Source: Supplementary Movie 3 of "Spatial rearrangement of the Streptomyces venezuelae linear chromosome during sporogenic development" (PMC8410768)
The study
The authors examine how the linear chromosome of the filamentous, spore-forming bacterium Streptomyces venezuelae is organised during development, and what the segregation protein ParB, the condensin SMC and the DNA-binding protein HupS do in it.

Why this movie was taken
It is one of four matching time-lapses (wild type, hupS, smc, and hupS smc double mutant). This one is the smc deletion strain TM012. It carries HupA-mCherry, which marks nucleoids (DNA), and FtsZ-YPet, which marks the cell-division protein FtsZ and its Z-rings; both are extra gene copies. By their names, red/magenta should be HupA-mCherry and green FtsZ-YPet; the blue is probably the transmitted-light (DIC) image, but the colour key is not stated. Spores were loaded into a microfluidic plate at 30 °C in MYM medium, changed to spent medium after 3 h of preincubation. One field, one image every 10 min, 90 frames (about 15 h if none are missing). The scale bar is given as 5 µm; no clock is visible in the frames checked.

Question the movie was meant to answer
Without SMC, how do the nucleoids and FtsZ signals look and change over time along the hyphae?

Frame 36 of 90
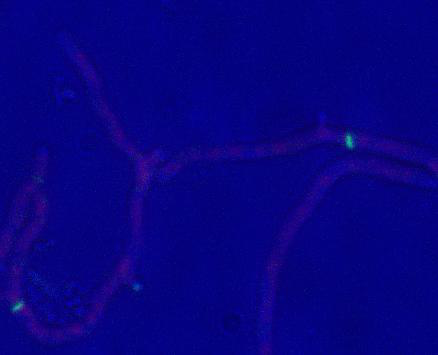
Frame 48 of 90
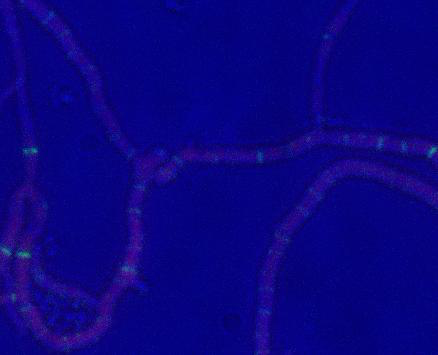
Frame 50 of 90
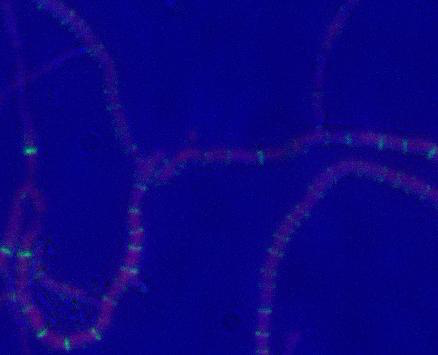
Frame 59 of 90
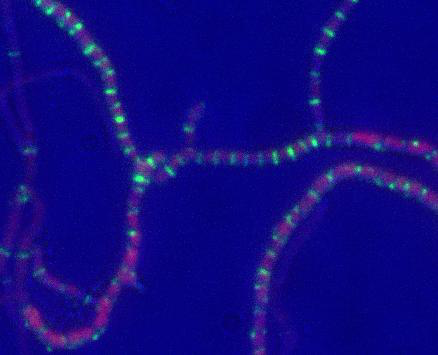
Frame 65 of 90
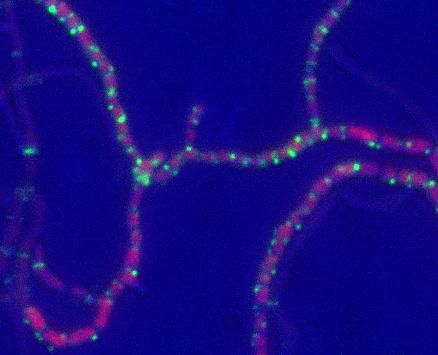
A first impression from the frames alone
The first two vegetative FtsZ rings later mark the exact borders between early- and late-sporulating stretches. Frames: the ring that appears just beyond the slender branch's base at frames 34-36 keeps a band at nearly the same place until about frame 56. HupA-mCherry brightens abruptly on its outer side at frames 54-59, while the hypha on its inner side is still building its ladder. The other early ring, at the outer end of the bend, sits where the bright sporulating blocks stop. Beyond it the hypha stays dim and unbeaded. The ring below the spore bodies (frame 39) likewise lies between an early lower hypha and a later upper one. Established: vegetative cross-walls divide Streptomyces hyphae into compartments. Inference: each compartment commits to sporulation on its own, and walls laid about 2.5 h before the ladders decide which DNA sporulates together. The notes suggested compartment-wise timing but did not trace these borders to particular earlier rings.

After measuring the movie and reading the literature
Some early cross-walls later border spore-forming stretches
In one germling of a filamentous bacterium, both sharp borders between stretches that made spores early, late or not at all lay where a single division ring had formed hours before, but three of five such early rings did not become borders.

Streptomyces grows as long, branched cells cut only occasionally by cross-walls, and later turns whole stretches into spores by laying down a ladder of division rings. The first reader claimed that the earliest single FtsZ rings in this smc mutant later mark the exact borders between stretches that sporulate early, late or not at all.

What cannot be settled comes first. No membrane dye or bleaching test exists here, so whether these rings closed into walls, and whether walls cause the borders, is untested. And the rule is not general: of five early rings on four traced stretches, three did not become sharp borders.

For the two main rings the pixels bear the claim out. The ring beside the slender branch appears at frame 34 and keeps its place to frame 65. The DNA marker HupA is near level across it until about frame 45, then the outer side brightens to about 2.6-fold at frame 59. Outer rings start at frames 44-48, the inner ladder at 54-57. The bend ring is cleaner: over threefold brighter on the bend side by frame 66, the edge usually within 3 pixels, and no ladder outside. An automatic search found exactly two sharp HupA steps, both at early rings and none elsewhere. The third ring, below the spore bodies, parts stretches that differ only briefly, about twofold at frame 49 and not at all by 57.

The pattern is not confined to the smc mutant. One ring each in the wild-type, hupS and double-mutant movies ends at the base of a spore chain. They were chosen by eye; in hupS some rings form beyond it, and in the double mutant the two sides already differed early. A second wild-type ring carries a weaker step between two unsporulated sides.

The best explanation is that these rings built vegetative cross-walls and each compartment entered sporulation as a unit. A hidden earlier difference could set both ring and border. The strongest causal evidence lies elsewhere: in S. venezuelae without SepX, and so without cross-walls, ladders spread through the mycelium, while in wild type they form within the tip compartment. SepH work says likewise and notes that cross-walls often sit at branch points.

The source paper takes a sporogenic compartment for granted and shows such chains in Fig. 2 and Fig. S7C, but does not trace a border to an earlier ring in what I read. The principle is known; the added part is tracing named rings to borders and counting those that fail. Next: follow many early rings with a membrane dye and a bleaching assay.

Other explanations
1. Chance alignment. For: 3 of 5 early rings are not borders. Against: 2 of 2 steps at early rings, none elsewhere; one more in each of three movies, though chosen by eye. About 0.05.
2. The early ring is just the first rung of the ladder. For: the three non-border rings end up inside ladders. Against for the border rings: the branch ring precedes the inner ladder by about 20 frames; the bend ring never has a ladder outside it. About 0.05.
3. A hidden earlier difference (age, branch, growth zone) sets both ring position and border. For: the branch ring sits beside a branch point, where cross-walls are known to lie (PMC7968930); in hupS smc the sides already differed early. Against: HupA near level when the rings formed in the other movies. Not excluded, about 0.35 (compatible with the ring being a wall).
4. FtsZ-independent cross-membranes as the barrier; described in other Streptomyces, where membranes with wall material were permeable in 71% of cases (PMC4909990). Not testable here.
5. Optical cause (focus, overlap, bleaching): same-frame comparison and stable edges argue against. About 0.02.

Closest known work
Nearest: PMC8748795 (opened), S. venezuelae FtsZ-YPet time-lapse. Same: wild-type ladders form near-synchronously within the tip compartment; without cross-walls (sepX) they form throughout the mycelium; cross-walls are needed for coordinated progression. Left as new: following individual early rings to later HupA borders, including between internal compartments, and the count that only some become borders.
PMC7968930 (opened): same species; ladders in the tip compartment, cross-walls often at branch points; with fewer cross-walls ladders run through unsegmented, branching compartments. Same principle, no ring-to-border tracing in the passages read.
PMC4909990 (opened): distinct compartments, cross-membranes, variable permeability; not about sporulation borders.
PMC4852455 (opened): chromosomes segregated within a sporogenic hyphal compartment; no early-ring tracing in the passages read.
PMC4990651, PMC5680176, PMC4852450 seen only in search results, not opened.

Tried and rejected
Rejected: "all early rings become borders" (3 of 5 do not). Wild-type second ring, lower on the same hypha (from frame 18-20): a weaker step, log2 -0.28 to -0.99, between two sides that both stay unsporulated, so a HupA step alone does not prove a sporulation border.
Method failures: first trace used wrong waypoints, second wandered onto the lower hypha; replaced by a corridor trace. First ring tracker lost a ring when the hypha moved about 9 px; replaced by arc-length tracking. One script crashed on zero values and was rerun. The kymograph B path start jumps at frame 53 and was corrected. The hupS trace has two short spurs; only 20 px flanks of the ring are used, and its edge strays 5-8 px at frames 40-41. The branch-ring edge strays up to 12 px before frame 52, when there is little step to locate. The census skips about 24 px at path ends, and untraced hyphae (slender branch, far left, thin bend branch).

